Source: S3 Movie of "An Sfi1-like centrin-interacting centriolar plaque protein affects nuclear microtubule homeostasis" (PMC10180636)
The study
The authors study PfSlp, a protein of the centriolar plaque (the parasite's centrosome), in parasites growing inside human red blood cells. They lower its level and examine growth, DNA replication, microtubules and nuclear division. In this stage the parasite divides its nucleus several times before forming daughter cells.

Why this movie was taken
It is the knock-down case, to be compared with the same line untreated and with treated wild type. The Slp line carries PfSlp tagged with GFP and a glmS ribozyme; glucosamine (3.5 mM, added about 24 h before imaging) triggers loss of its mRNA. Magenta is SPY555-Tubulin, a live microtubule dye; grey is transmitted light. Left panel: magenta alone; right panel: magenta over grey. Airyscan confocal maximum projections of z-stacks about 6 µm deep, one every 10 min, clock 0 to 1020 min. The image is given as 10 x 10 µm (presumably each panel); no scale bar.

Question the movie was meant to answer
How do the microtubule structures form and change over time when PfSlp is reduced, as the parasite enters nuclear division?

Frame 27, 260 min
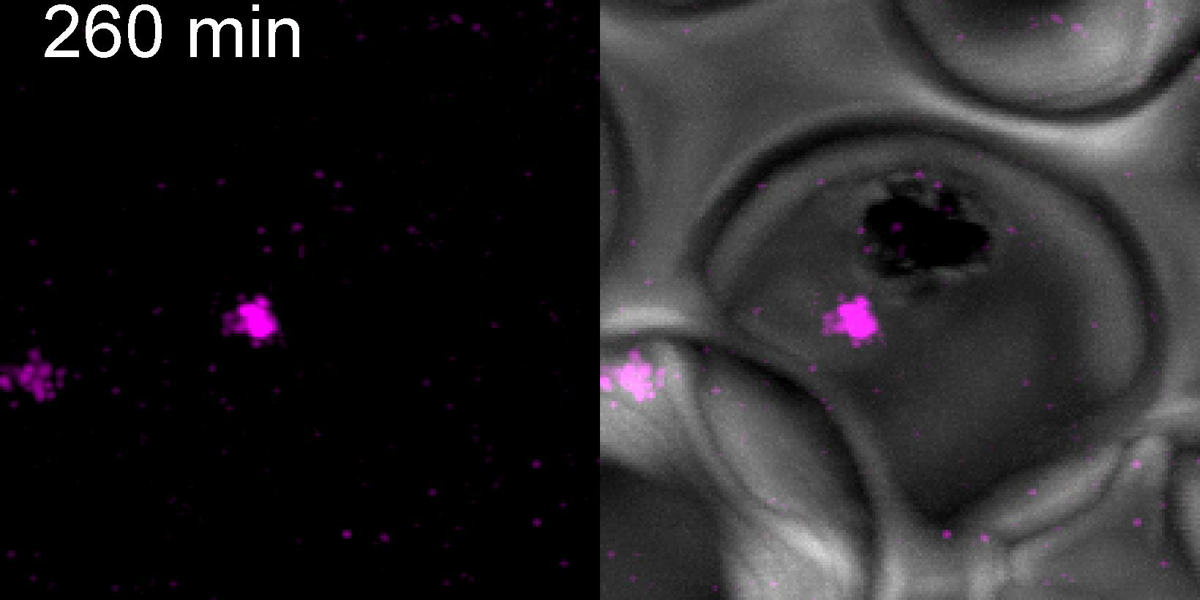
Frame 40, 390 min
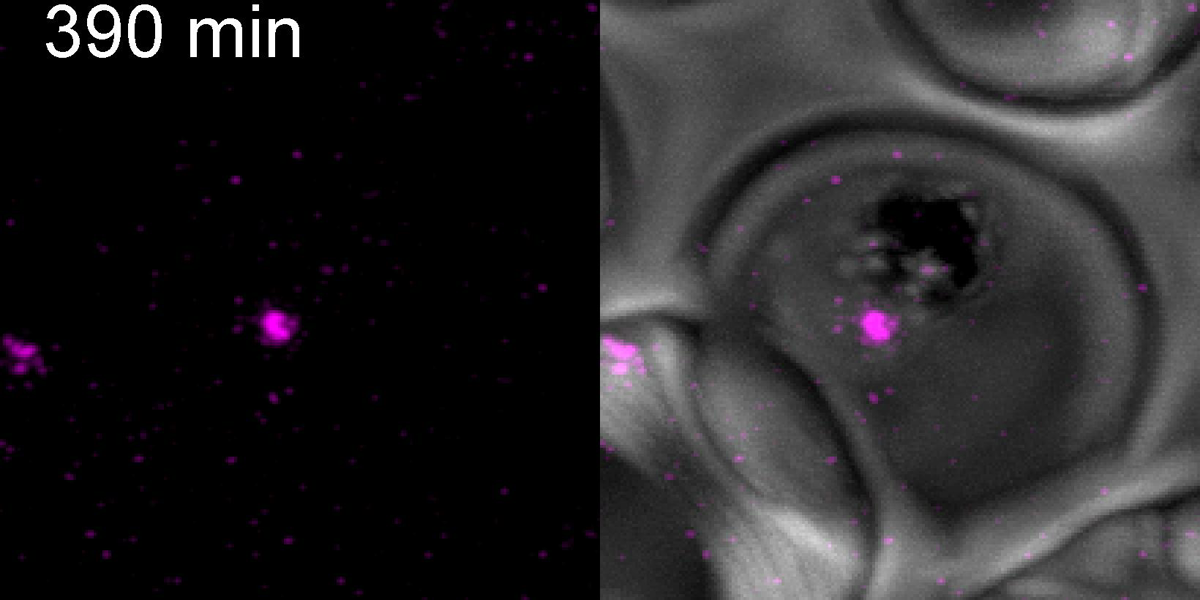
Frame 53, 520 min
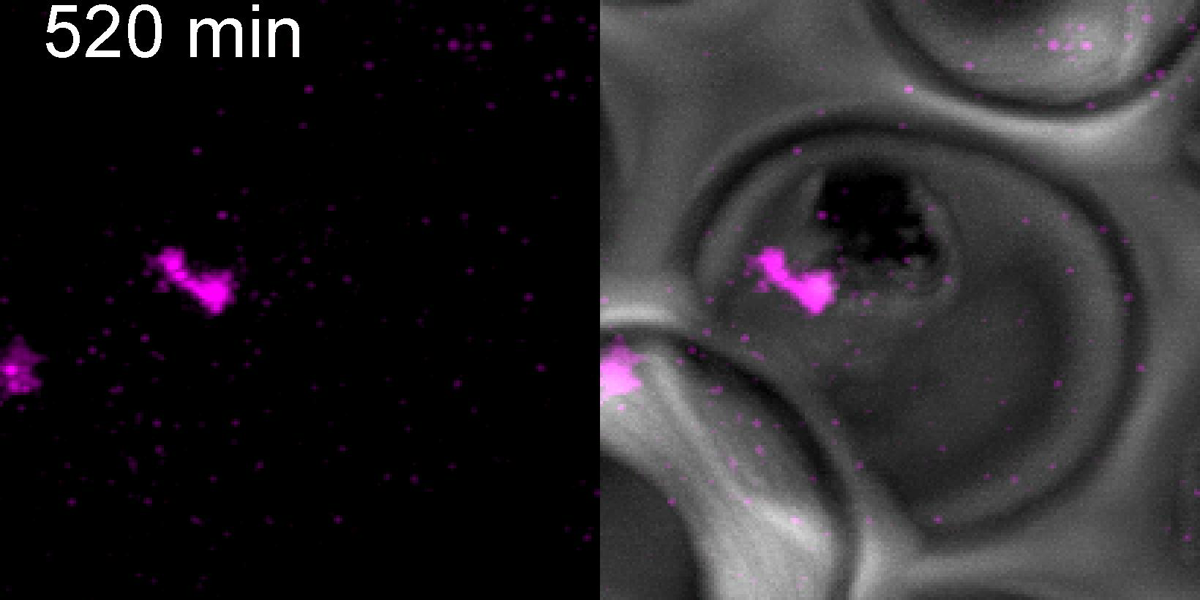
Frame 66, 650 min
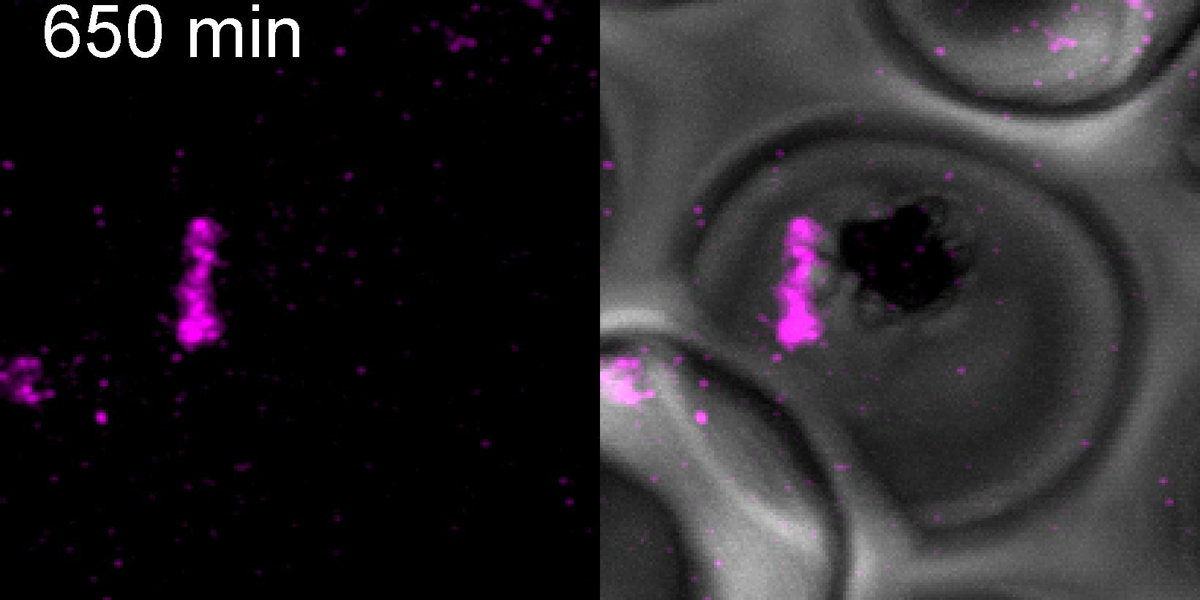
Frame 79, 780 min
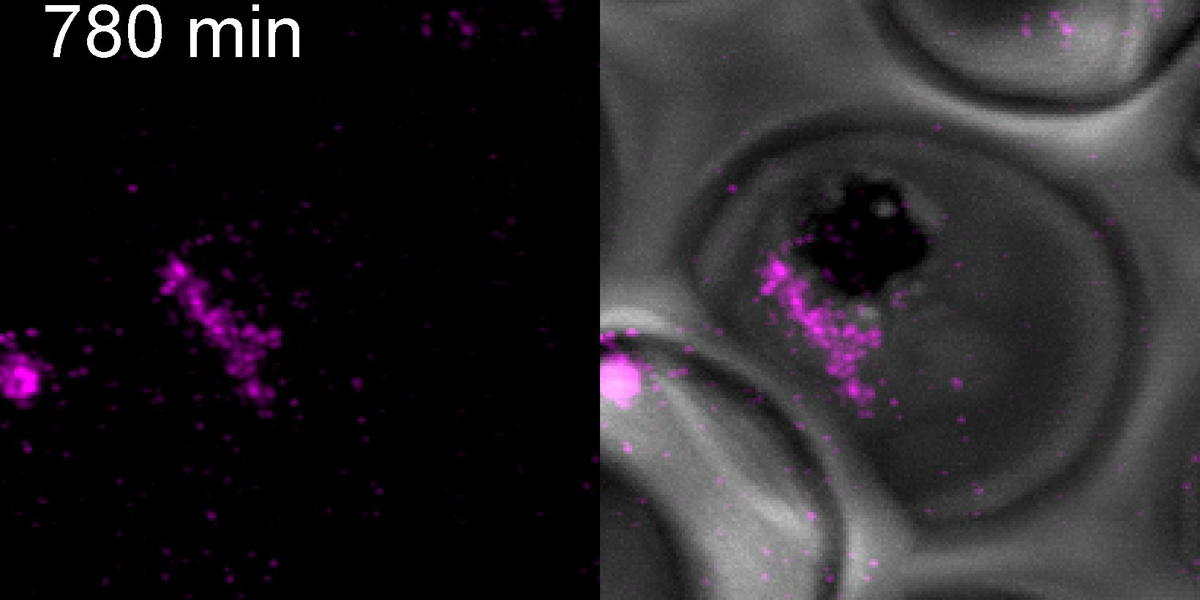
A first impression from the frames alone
Polymer in one unresolved array seems to rise and fall in waves about 5 h apart, as if nuclear cycles continue without spindle separation. SPY555-Tubulin in the array becomes bright at three times: near 200 min (compact focus), 510-520 min (dumbbell closing up) and 830-860 min (rod brightens and side masses appear). Two dim phases lie between them, about 400-490 and 690-820 min. The onsets are about 310-320 min apart. The notes treat these as separate events (loosening, failed extension, added polymer). Inference: a mitotic oscillator may keep triggering assembly and disassembly on an array that never separates, so each wave acts on the old spindle and the third overloads it. The companion DNA-dye movie, where DNA grows several-fold without dividing, would fit. Three onsets in one cell do not prove periodicity, and the first dimming resembles normal loosening in the controls.

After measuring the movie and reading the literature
Stalled malaria spindle may restart alongside DNA copying
In two malaria parasites low in a centrosome protein, the spindle of a nucleus that failed to divide loosened and then condensed again, and in the only one of the two with a DNA dye the re-condensing came together with a roughly threefold rise in DNA signal, as if a new division cycle had started.

What could not be tested comes first. This movie has no DNA, centrin or S-phase marker, and only one other knock-down cell has a DNA dye. The link to a continuing nuclear cycle therefore rests on one event in one cell, with a borderline statistical test.

In the knock-down cell the array does become bright, dull, bright, duller and bright, with onsets near 190-220, 490-510 and 830 min. Polymer does not rise and fall in waves: integrated tubulin is a staircase with one clear fall of about 40% at 400 min, a shallow one while the rod lengthens, and a final five-fold rise that does not reverse. The neighbouring parasite's cluster does not dip and brightness is unrelated to sharpness. At 400 the compact focus breaks up within 10 min, draws out into two nearly separate lobes by 490, then closes into one mass with about twice the earlier signal.

Loosening and recompaction without separation occurs in 2 of 2 knock-down cells; in 3 of 3 controls dimming is followed by duplicated foci. In S5, both compactions before 700 min accompany a DNA rise. The second is striking: DNA is flat for about four hours, then triples at 570-610 as the undivided array recompacts, with sharpness unchanged. Against this, a smaller DNA step at about 780 comes while the spindle loosens, so 2 of 3 steps fit. A circular-shift test gives r 0.51 with 5% of shifts as good, and 7% in 350-750 min. The association is suggestive.

In normal nuclei, compaction coincides with S-phase onset, including in sister nuclei after division (PMC10470535). The best reading, about 50%, is that a further nuclear cycle began in an undivided nucleus. The main rival, about 30%, is one long mitosis whose overloaded spindle stretches and relaxes. Mechanism is untested, and replication in S3 is inference.

Two parts should be dropped. Three intervals in two cells show no oscillator, and published spindle durations scatter widely. The 830 min rise also occurs in 2 of 3 controls, and bulk tubulin rises with age with or without knock-down.

The authors already report extensions and contractions, DNA increase without division and, in a reviewer response, this S5 cell's stepped DNA with one nucleus. Figures 2, 3, 4, S7, S8 and S9 contain no per-cell tubulin time course. What remains new is one coincidence of recompaction and DNA step in an undivided nucleus.

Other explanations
1. One prolonged mitosis: an overloaded spindle stretches and relaxes, no new cycle (the paper's wording). For: S3 geometry at 400-600 fits; the S5 DNA-tubulin association is only borderline; a later DNA step occurs during loosening. Against: tubulin doubles at recompaction; in S5 DNA triples then. About 30%.
2. Two daughter arrays formed at about 490 min and overlap in projection; later brightening is second-generation spindles side by side. For: near-complete separation at 490, no DNA label in S3. Against: single blob 550-600; S5 counted as one nucleus by the authors to 450 min after collapse. About 15%.
3. Focus, drift, bleaching, saturation. Against: neighbour and sharpness. Under 5% for the first dip; clipping, projection and spreading do shape amplitudes, including most of the second dip.
4. Third rise is late-schizont tubulin accumulation or new organising centres: about 70% for that rise (2 of 3 controls show it).
5. Strict mitotic oscillator with 5 h period: about 5-10%. Published knock-down spindle durations scatter (first: mean 307, points about 150-470 min; second about 150; Fig 4B).
6. DNA-dye effects: late Hoechst permeability and phototoxicity are flagged by the authors, and live DNA dyes can inhibit mitosis (PMC8473725). This could alter S5 but does not itself predict a step at recompaction.

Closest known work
NEAREST: PMC10470535 (opened). Hemispindle-to-focal-spindle rearrangement coincides with S-phase onset in the first nucleus and again in sister nuclei. Same: compaction with DNA replication. Left as new: the coincidence in a nucleus that has not divided (1 event, 1 cell).
PMC8473725 (opened): normal cycle of hemispindle, collapse, elongation, hemispindle, collapse; normal division only.
PMC10180636 (source, opened): DNA rise without division; extensions and contractions; not linked.
PMC11237077 (opened by keyword): NDC80/Nuf2 loss, impaired karyokinesis, some very large nuclei, several centrin foci on one nucleus; no live tubulin-DNA time course in passages returned.
PMC12946202 (opened by keyword): ARK1; no such time course in passages returned.
PMC8620465, PMC11078010 (search openings only): abnormal nuclear division.
The source introduction cites that microtubule-depolymerising drugs do not noticeably delay DNA replication, so uncoupling from spindle success is accepted.

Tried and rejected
Rejected: three full rise-and-fall waves of polymer (staircase); focus, bleaching or dye for the main dips; 830 rise as knock-down-specific (S1, S4 show it); a 5 h period (too few intervals). The thresholded DNA measure exaggerates the step; the disc sum still gives about threefold. A check also flagged apparent DNA steps at 70 min (x2.18, recovery from registration bars at 30-50) and 470 min (x1.31, within plateau scatter); both discarded, without compaction. The S5 peak is clipped when compact, weakening any correlation. S4 DNA is spoiled by bars and many nuclei; qualitative only. At 890-900 in S5 DNA (414, 466) and tubulin peak (247, 255) rise together, but DNA is saturated and the movie ends, so it is not counted.

